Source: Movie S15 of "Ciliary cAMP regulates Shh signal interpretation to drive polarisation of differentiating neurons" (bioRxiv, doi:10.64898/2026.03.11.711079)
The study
The authors electroporate chick embryo neural tubes in ovo, culture slices of the trunk spinal cord, and film newborn neurons for hours. They test how signalling through the primary cilium relates to the actin cytoskeleton and to the formation of an axon.

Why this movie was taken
It is part of the basic description of actin in normal neurons, with no drug or knockdown. A differentiating neuron undergoing axon extension expresses F-Tractin-mKate2 (a filamentous actin probe) and GFP-GPI (a cell membrane marker); Neurogenin-2 was co-electroporated to promote differentiation. Left panel: merge, F-Tractin magenta, GFP-GPI green. Right panel: F-Tractin alone in false colour, apparently blue for low and red for high signal. Neighbouring cells may also be labelled. Methods for F-actin imaging: 40x objective, stacks of 40 to 50 sections 1.5 µm apart, every 5 min. The printed clock, read as h:min, runs from 0:00 to 3:35. No scale bar is visible in the frames supplied.

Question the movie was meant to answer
How is F-actin distributed in a neuron during axon extension, and does this distribution or the cell's outline change over time?

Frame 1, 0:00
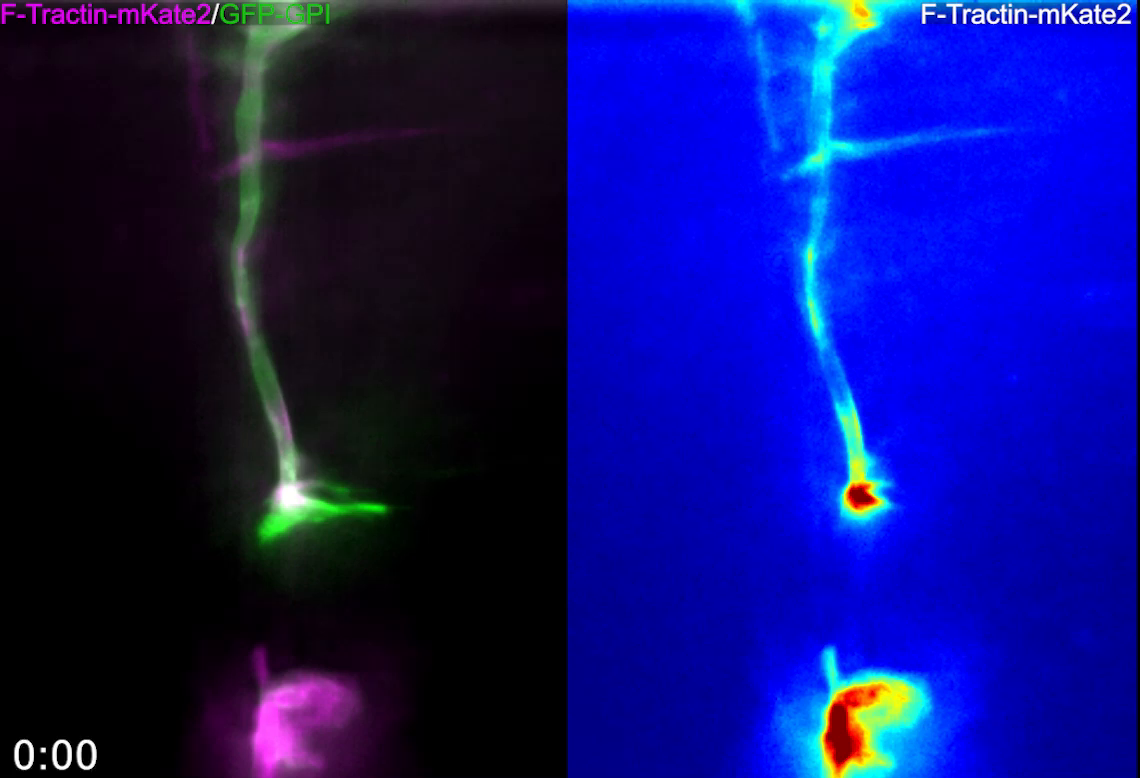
The system is a newborn neuron in the chick trunk spinal cord, pushed toward differentiation by Neurogenin-2 and now building its axon. In growing axons generally, actin polymerises at the leading membrane and is drawn back by myosin-assisted retrograde flow, while microtubules advance behind it and consolidate the shaft. F-Tractin reports filamentous actin and GFP-GPI traces the cell surface, so this undrugged movie can ask whether actin stays where it is now and whether the outline moves with it.

At 0:00 the neuron is already strongly polarised. A long, narrow process ends in a spread, pointed terminal, probably the growth cone, whose arms reach out almost at right angles to the shaft. The cell body is not identifiable, so the direction of the soma is inferred. F-actin is concentrated in a compact hotspot at the neck of this terminal, with weaker, patchy signal along the shaft. The arms are rich in GFP-GPI but show comparatively little F-Tractin; thin actin bundles there could fall below the display range, and crowded or folded membrane could strengthen GFP-GPI.

The F-Tractin-rich, GPI-poor cell beyond the tip and the thin process crossing the shaft probably belong to neighbours. One frame cannot show whether the terminal is advancing, exploring or retracting.

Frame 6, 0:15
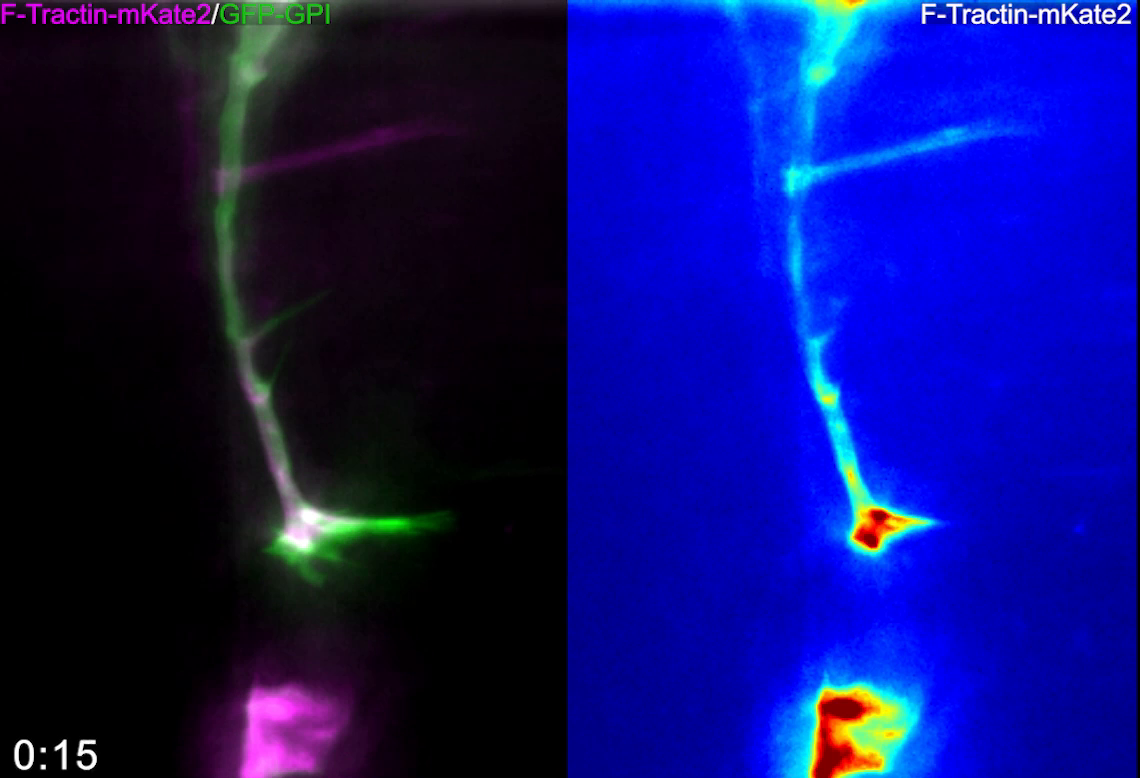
The neuron is reshaping its terminal, which behaves like an exploring growth cone: it lengthens one side arm while repeatedly rebuilding the others. The long GPI-rich arm is about half as long again as at 0:00. It first put out a hair-thin tip, then by 0:15 the arm had thickened along that line. On the opposite side, the broad lobe broke up into short fingers.

F-actin has spread from the compact neck hotspot into the base of the long arm, probably supporting its growth. The hotspot also reached briefly up the distal shaft at 0:10, so this pool is remodelled within minutes. Growth alone does not show that the arm is firmly attached or invaded by microtubules.

The shaft is protrusive too. A GPI-rich side spike with an F-actin spot at its root appeared by 0:05 and had collapsed to at most a stub by 0:10; finer spikes then arose nearer the terminal. These suggest local actin nucleation, with too little stabilisation to make a branch.

The neck has moved slightly forward, but the cell body end and a neighbour's process crossing the shaft shift the same way, so net axon advance is unproven.

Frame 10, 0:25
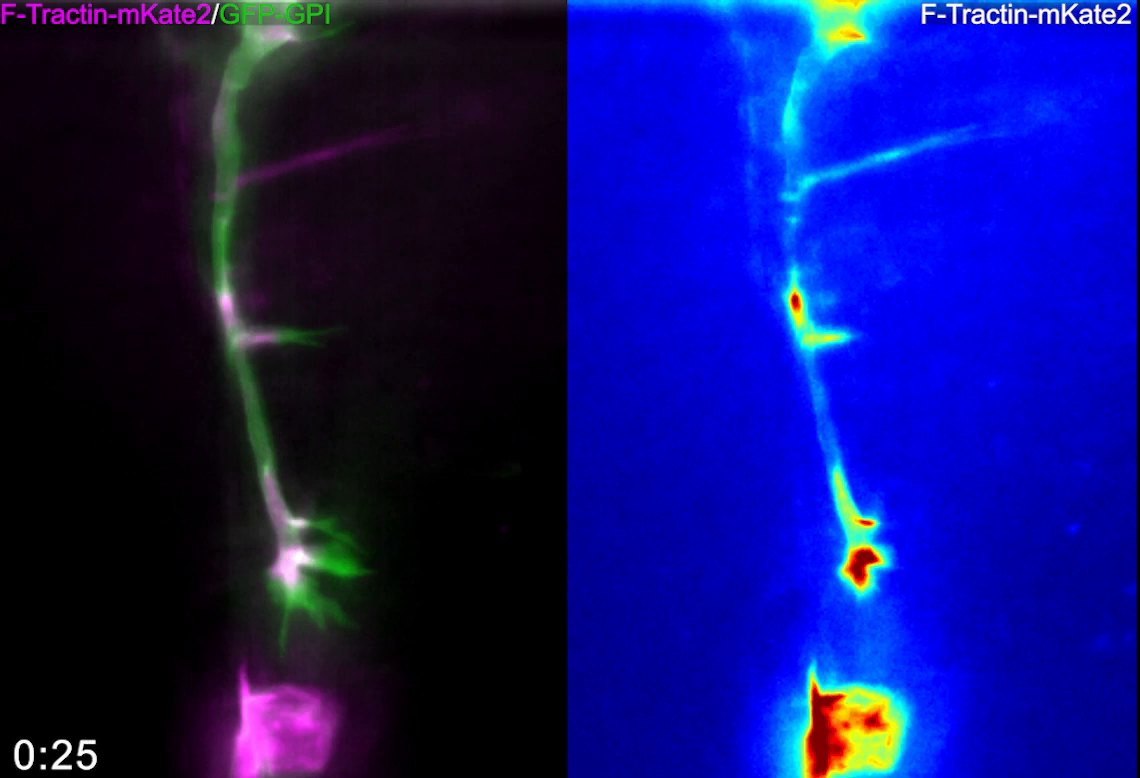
The growth cone abandons its long side arm and redirects its protrusions. By 0:20 the arm has collapsed into a fan of short GPI-rich fingers, and by 0:25 a broad lobe and several spikes point more toward the axon's path. Lost adhesion, or actin disassembly with myosin-driven withdrawal, could explain so fast a collapse.

The F-actin hotspot divides at 0:20. Its larger part then moves forward with the terminal, while a small focus stays behind at the root of a side finger. Since the terminal gains ground on both the shaft's side protrusion and the neighbour beyond the tip, real axon advance is now likely.

The shaft replaces its fine spikes with a triangular, veil-like protrusion, then a narrow one with F-actin along its inner half. A new F-actin patch lies just behind it, while the shaft ahead is comparatively poor in F-Tractin. This suggests local assembly, though a travelling actin wave is possible.

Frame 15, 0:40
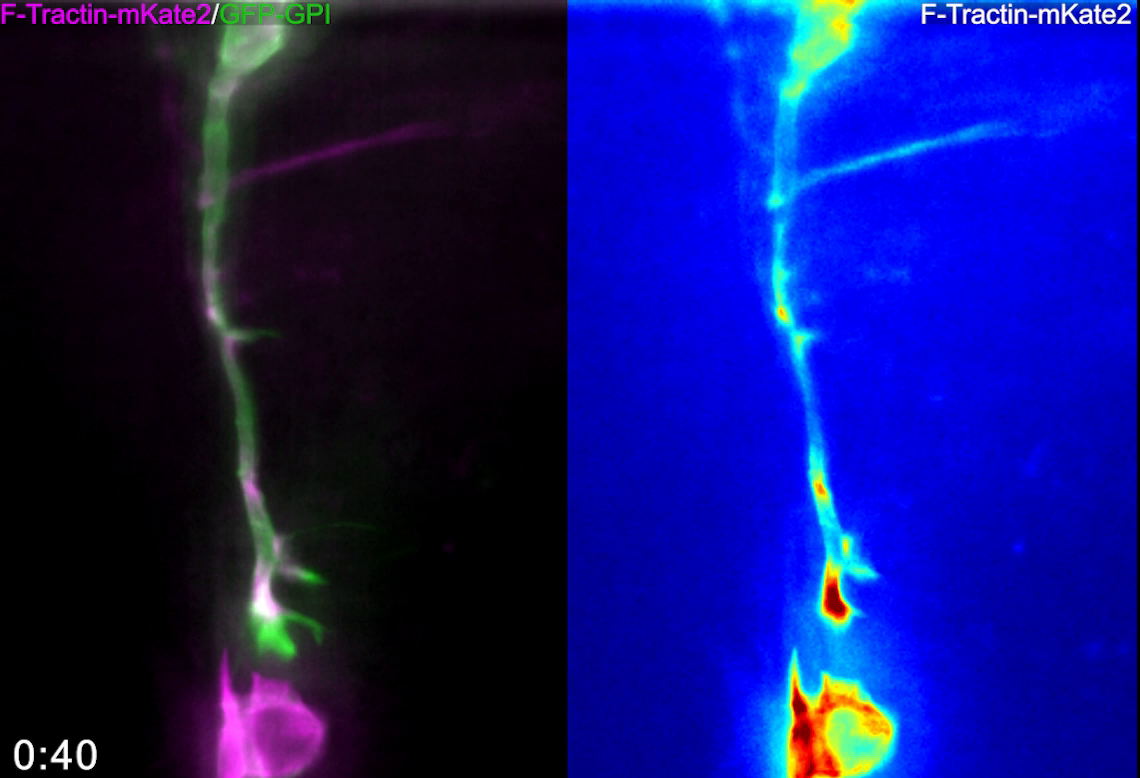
The axon advances by turning the back of its growth cone into shaft. The F-actin hotspot pulls away from the shaft's side protrusion, rounds up by 0:35, then stretches along the axon by 0:40. A side arm rooted in the hotspot at 0:30 is left behind on the new shaft, shrunken, with weak F-actin at its base. Probably microtubules invade and narrow the neck while actin assembly continues ahead. The leading fan narrows into a hooked, GPI-rich lobe, and its outermost tip gains less ground than the neck.

The shaft protrusion briefly opens into a small, growth-cone-like fan at 0:30, as the F-actin patch behind it fades and a focus appears at its root. By 0:35 it is a thin filament, so it fails as a branch. Other shaft foci come and go, including one at the axon's proximal end; stepwise travel of a wave remains unproven.

A rounded, double-labelled body at that end is probably the soma, supporting the inferred polarity; drift or somal movement could have brought it into view.

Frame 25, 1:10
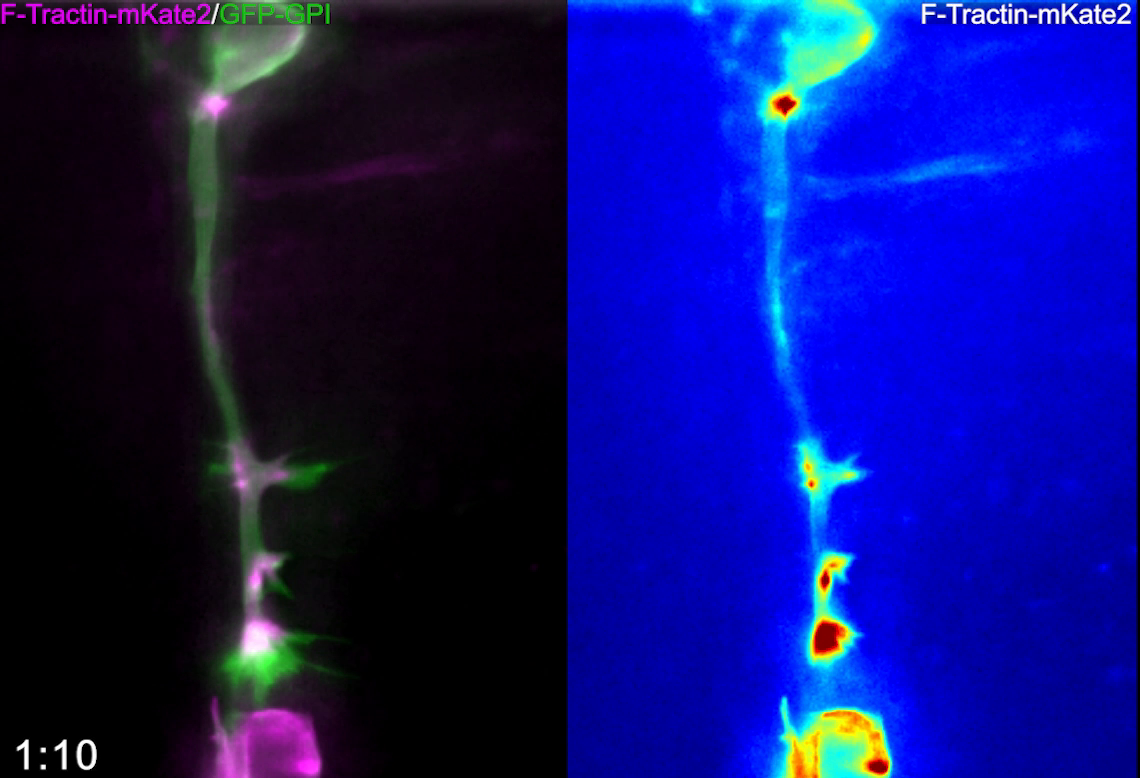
The neuron repeatedly relays its actin-rich zone forward while its growth cone advances modestly. The hotspot stretches along the neck from 0:50, and its brighter part is left behind the fan by 0:55-1:00. It then divides at 1:05, and by 1:10 the front portion dominates beneath a splayed, GPI-rich fan. This probably combines disassembly behind with new assembly ahead, though forward flow is possible. The remaining rear pool feeds a long filament at 1:05 that shrinks to a short, F-actin-rich hook by 1:10.

The distal shaft sprouts on both sides from 0:50, and one site stays active through repeated reshaping, ending as a fan with F-actin at its root and a GPI-rich tip. It has lasted about 20 minutes, no longer than the earlier shaft protrusion, so it is not an established branch. A spike nearer the soma, with F-actin at its root at 0:55-1:00, shrinks to an F-actin-rich stub by 1:05 and is gone by 1:10.

F-actin also flares at the axon's base: present at 0:55-1:00, faint at 1:05, then intense at 1:10. The tapering cell body there strengthens its identification as the soma. The flare could be local contraction or the start of a wave.

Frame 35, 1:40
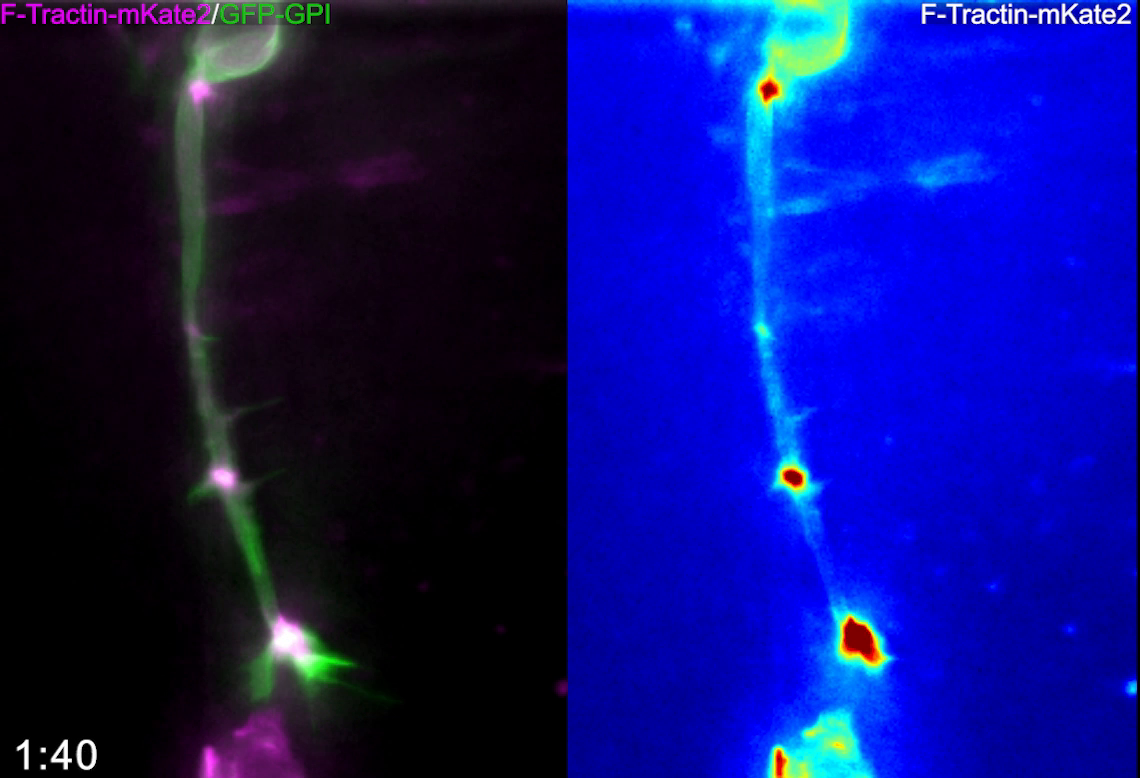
The neuron now appears to send F-actin along its axon toward the tip. A focus arises midway along the shaft at 1:15 and lies closer to the growth cone in each frame, by about a third of a soma width per step, until it reaches the actin left at the failed branch at 1:35. There it stalls as a compact hotspot bearing spikes on both sides at 1:40. The steady forward steps favour a travelling actin wave, known from cultured hippocampal neurons (PMC5741660), though successive local assembly could look similar. Flares at the axon's base recur, fading at 1:15-1:20 and 1:35 and returning at 1:25-1:30 and 1:40, so they may start waves, but the link is unproven.

The distal branch thins by 1:20 and by 1:25 only an F-actin knob remains at its site. The rear actin pool moves forward and fuses with the growth-cone hotspot by 1:30. The cone's membrane reaches the neighbour's surface at 1:15-1:20, and an F-actin-rich strand bridges the two cells at 1:25, probably a brief contact, since the gap reopens by 1:30. Either cell could have extended the strand. Axon length then stalls, while the growth cone swings sideways on a slim, F-actin-poor shaft and splits into two GPI-rich lobes, perhaps steering around the neighbour.

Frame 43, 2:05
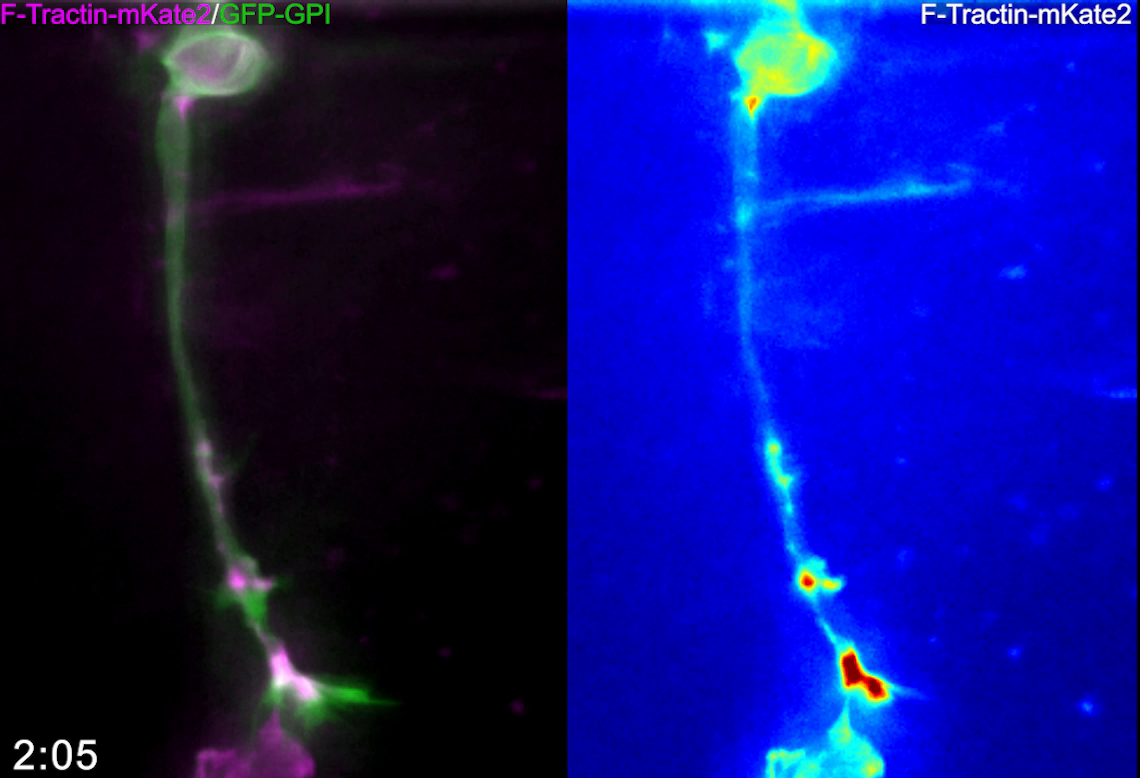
The neuron breaks up the F-actin packet on its shaft, and part of that activity then shifts toward the tip. The compact hotspot persists at 1:45 beside a GPI-rich side sprout, but by 1:50 it has given way to a string of F-Tractin foci with fine spikes. The foci nearest the growth cone gather into one spiked cluster at 2:00 that lies clearly farther forward at 2:05. A focus just behind the string also lies farther forward at 1:55, then fades. This fits forward movement with pauses and splitting better than one intact wave, but at five-minute intervals disassembly and renewed nucleation could give the same sequence.

Near the growth cone, a spike rooted in F-actin at 1:45 becomes a longer GPI-rich sprout, then shortens. By 2:05 the advancing cluster seems to have reached and absorbed its root.

The growth cone opens into a wide, many-fingered fan at 1:50 and narrows to one dominant side arm by 2:05, as its F-actin stretches into two joined lobes. The axon lengthens only slightly, by about 5% from its base to the hotspot. The neighbour again shows an F-Tractin-rich point toward the growth cone at 2:05, but contact is unproven. The flare at the axon's base is weaker at 1:50 and 2:00, without disappearing.

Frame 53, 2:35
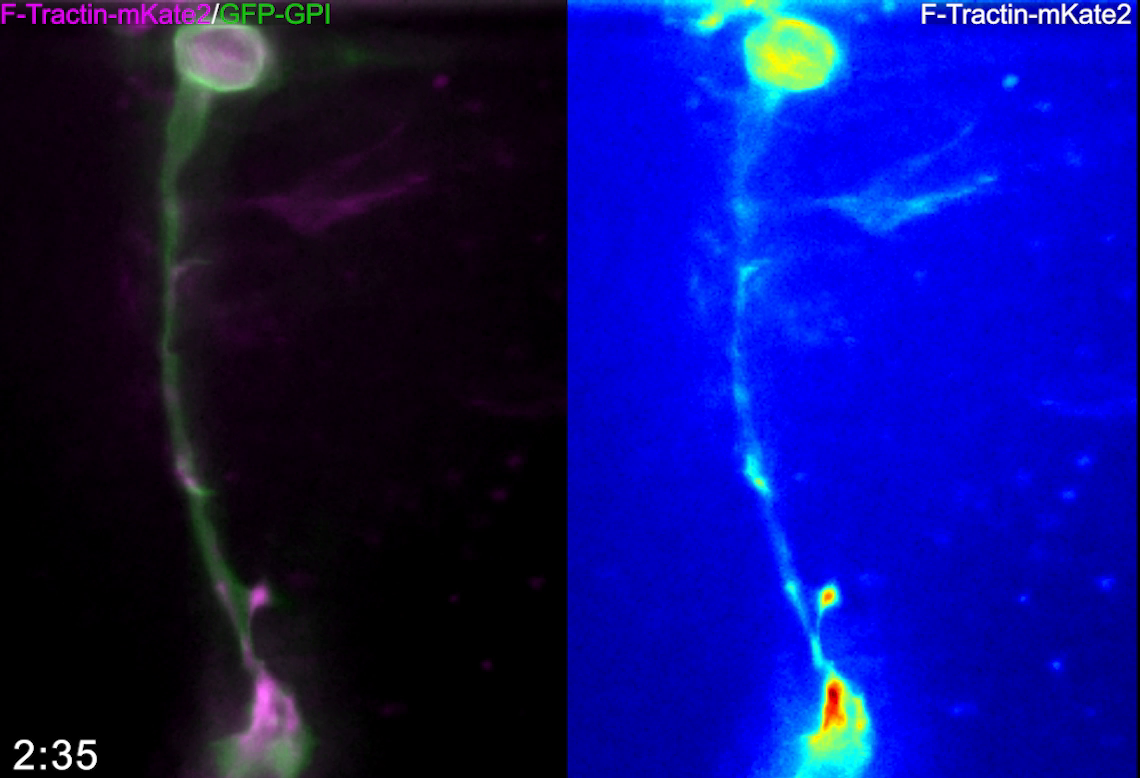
The growth cone forks and turns its activity toward the neighbour ahead. Its F-actin hotspot divides by 2:10 into a neck focus and one at the side arm's root, and a second limb, rich in both labels, reaches down to the neighbour. The side arm thins and shortens from 2:15, while GPI rises strongly over the neighbour at 2:15-2:20. By 2:35 an elongated F-actin strip sits over a broad GPI-rich zone there. The cone has probably spread onto that cell, but overlap in depth could look the same. The tip is no longer distinct, so axon lengthening is hard to judge.

Behind it, F-actin appears to move from the shaft into a side sprout. It is concentrated in the sprout's root at 2:15 beneath a longer GPI-rich tip, reaches into the shortened sprout at 2:20-2:25, then clears from the root and forms a terminal knob at 2:30-2:35. The shortening suggests a retracting remnant, although actin passing into a protrusion is also possible.

The flare at the axon's base intensifies to 2:25 and vanishes by 2:30, when a focus appears farther along the proximal shaft. That fits wave release, but the focus fades by 2:35 without a visible onward path.

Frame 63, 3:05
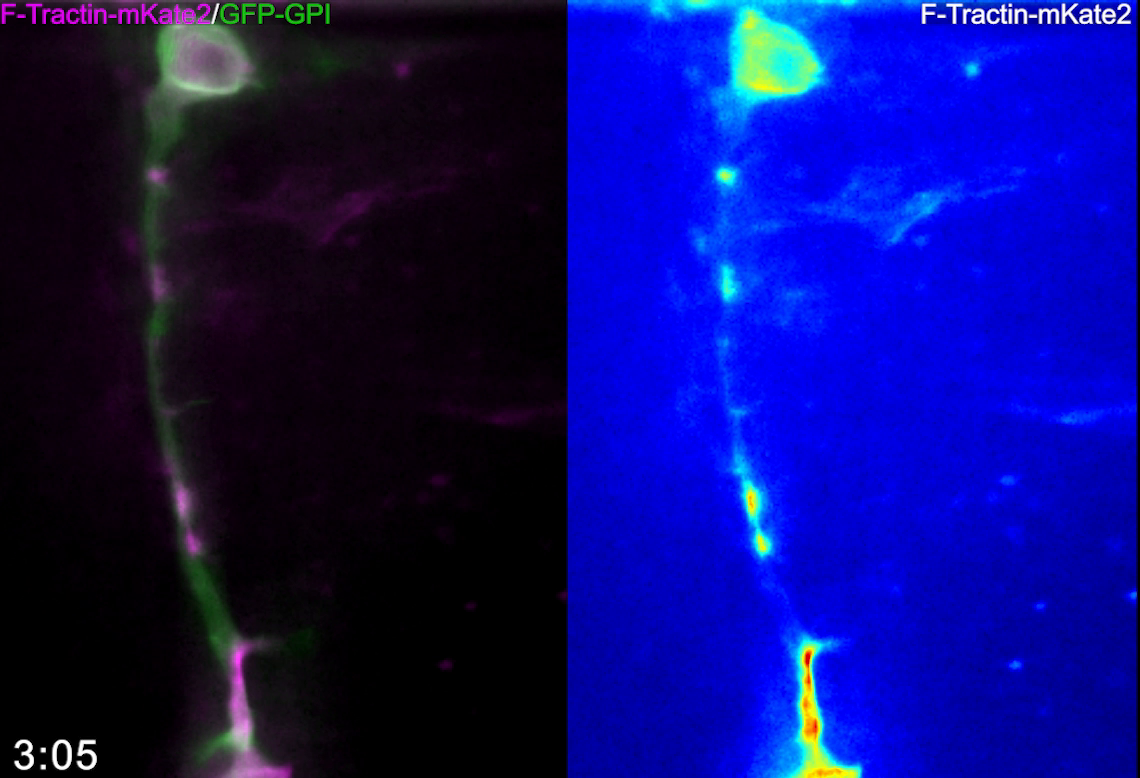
The neuron now appears to lengthen its axon again. The soma barely shifts, while the broad growth cone of 2:35 narrows by 2:45 and largely passes out of view, leaving a slim, F-actin-rich strand where it lay. A spread, F-Tractin-rich zone with GPI-rich side protrusions lies beyond the strand at 3:05, probably the growth cone reopening, though the neighbour could contribute.

The strand persists from 2:50 and meets a thicker, F-actin-poor shaft at a sharp boundary. Actomyosin probably narrows this former neck while microtubules and cytoplasm fill the shaft behind it.

At that boundary the sprout loses its F-actin knob by 2:40, and actin is again concentrated at its root, beneath a thin spike with a faint GPI-rich tip that lasts to 3:05. So the knob did not mark the end of this site.

Farther back, shaft foci and spikes keep turning over, ending as two adjoining F-actin patches. Two new foci appear on the proximal shaft at 3:05, without a traceable path from the soma, again favouring local assembly.

